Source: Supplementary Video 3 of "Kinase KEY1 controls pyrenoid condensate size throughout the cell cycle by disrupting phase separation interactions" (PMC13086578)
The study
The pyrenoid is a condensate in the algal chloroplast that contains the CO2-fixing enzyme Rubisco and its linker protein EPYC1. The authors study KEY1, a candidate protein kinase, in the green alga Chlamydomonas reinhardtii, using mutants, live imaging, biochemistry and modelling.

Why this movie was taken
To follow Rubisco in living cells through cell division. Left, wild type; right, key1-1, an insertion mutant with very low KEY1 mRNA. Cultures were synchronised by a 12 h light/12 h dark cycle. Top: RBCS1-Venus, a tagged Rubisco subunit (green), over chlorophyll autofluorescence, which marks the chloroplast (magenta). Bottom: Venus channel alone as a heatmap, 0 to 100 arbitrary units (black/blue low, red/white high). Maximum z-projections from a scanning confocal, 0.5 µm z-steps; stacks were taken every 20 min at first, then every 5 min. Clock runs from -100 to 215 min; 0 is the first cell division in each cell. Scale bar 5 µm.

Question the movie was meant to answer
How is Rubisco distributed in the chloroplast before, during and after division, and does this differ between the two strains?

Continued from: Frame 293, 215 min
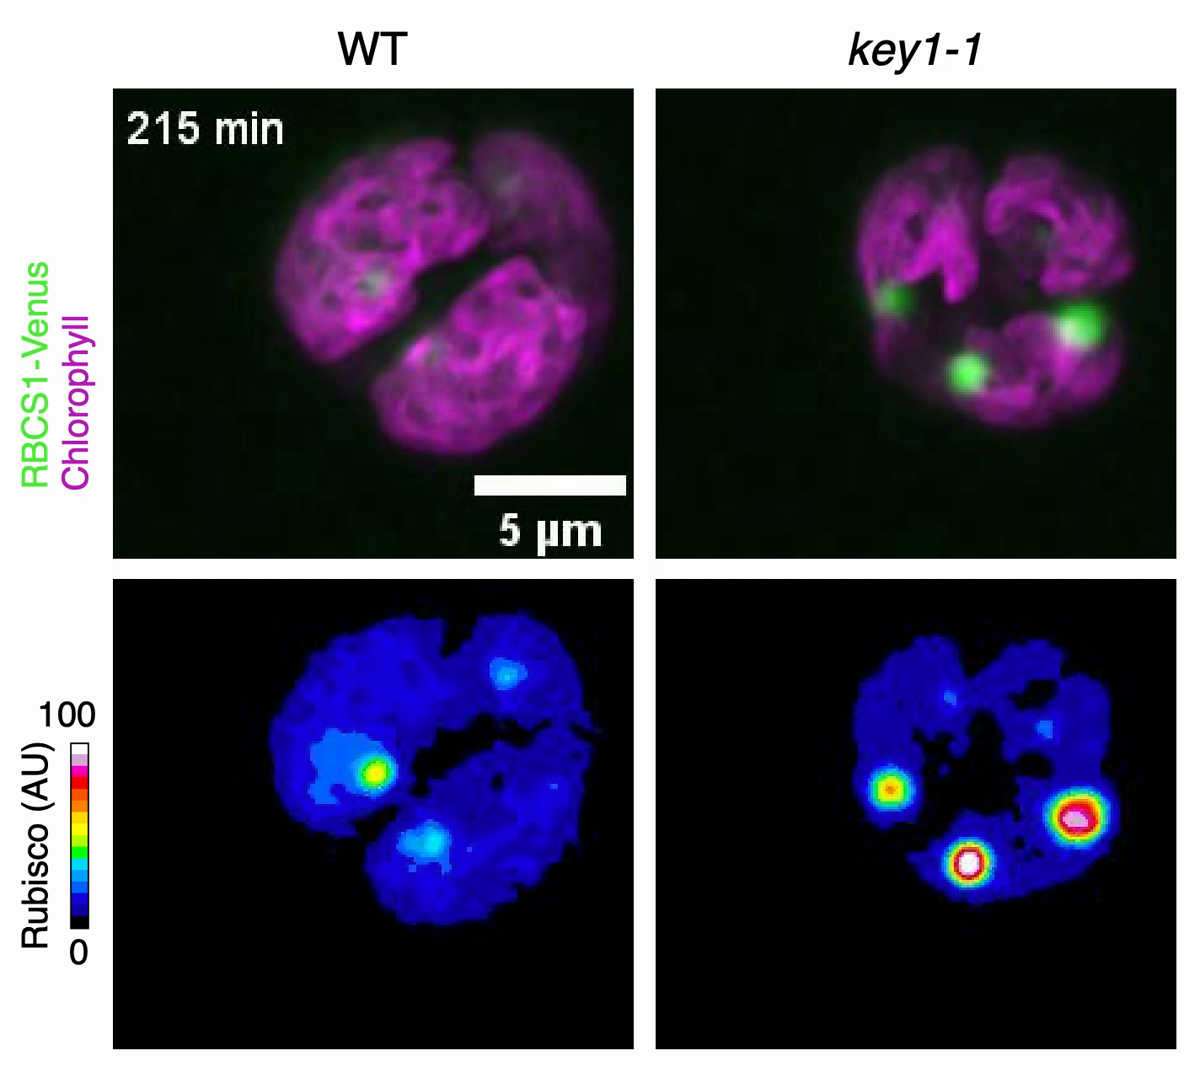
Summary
Rubisco, held together by EPYC1, can condense into the pyrenoid or disperse through the stroma. The wild-type cell switches between these states around division. Its single pyrenoid loses about a quarter of its signal by -80 min, more than half by -60 min and nearly all by -40 min; by -20 min RBCS1-Venus lies in low, broad patches and the stroma is about a fifth brighter. The chloroplast begins to cleave at 0 min and apparently again at 35–40 min, with Rubisco still dispersed. A first faint focus shows at 40 min, pyrenoids form in three visible lobes at 45–55 min, brighten until about 75–80 min as the stroma dims, then slowly fade, probably partly from bleaching or depth.

The key1-1 cell starts with three condensates and cleaves without dissolving them. Their positions shift as the chloroplast reshapes, and one dims and later recovers, perhaps because its depth changes. Around 50–60 min a furrow appears to pinch a small droplet from a large condensate. Three substantial condensates remain at 215 min, unevenly distributed among lobes, with the droplet barely detectable. KEY1 probably weakens EPYC1–Rubisco binding by phosphorylation, as KEY1 alters EPYC1 phosphorylation and reduces condensate number in engineered tobacco leaves (PMC13419457), but that mechanism isn't visible here.

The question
This movie answers the question clearly for these two cells and partly for the strains. Wild-type Rubisco is condensed at -100 min, dispersed from -20 to 35 min, and re-condensed in separate lobes from 45 min to the end. In key1-1 it is in several condensates throughout; compare -100, 0, 40, 120 and 215 min. Persistence through the same imaging argues that bleaching alone didn't remove the wild-type pyrenoid, and the stromal gain, then loss on re-condensation, supports dispersal and recovery.

Uncertainties remain: one cell per strain here, saturated mutant condensates, and projections that leave lobe membership and total Rubisco unclear. Timing also varies: in the paper's Videos 2 and 4, other wild-type cells lose their single large pyrenoid but already hold two or more condensates at the first division, while the key1-1 cell in Video 2 keeps several throughout. Video 1 shows one condensate in a KEY1-rescued cell, but not during division; causation still needs rescued and kinase-dead cells followed through division.

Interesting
First, this wild-type cell's Rubisco stays dispersed across two apparent cleavages and re-condenses as the second finishes, as if re-condensation awaited the last division. Video 4 argues against a strict rule, because there small condensates of Rubisco and EPYC1 reappear after the first division, disperse again and re-form later. Repeated cycling of the phosphorylation balance is possible; a reporter of EPYC1 phosphorylation in cells making two, four or eight daughters would test it.

Second, the probable fission droplet in key1-1 survives near a much larger condensate for over two hours. Either an envelope separates them or ripening is slow. Fission is moderately likely, because the parent condensate stretches and then shrinks as the droplet appears; the reason for survival is unknown. An envelope marker and photobleaching of one condensate, while watching the other for exchange, would distinguish these.

Third, some key1-1 condensates lie in chlorophyll-poor places, including the cup's opening at 0 min and gaps between lobes at 120 min. They may lack tubules and so receive little CO2. Confidence is low: the overlap with chlorophyll changes as cells reshape, and single slices in Video 1 show another key1-1 cell's main condensates enclosed by chloroplast, so lying outside it is unlikely. Electron tomography with Rubisco labelling would test this.

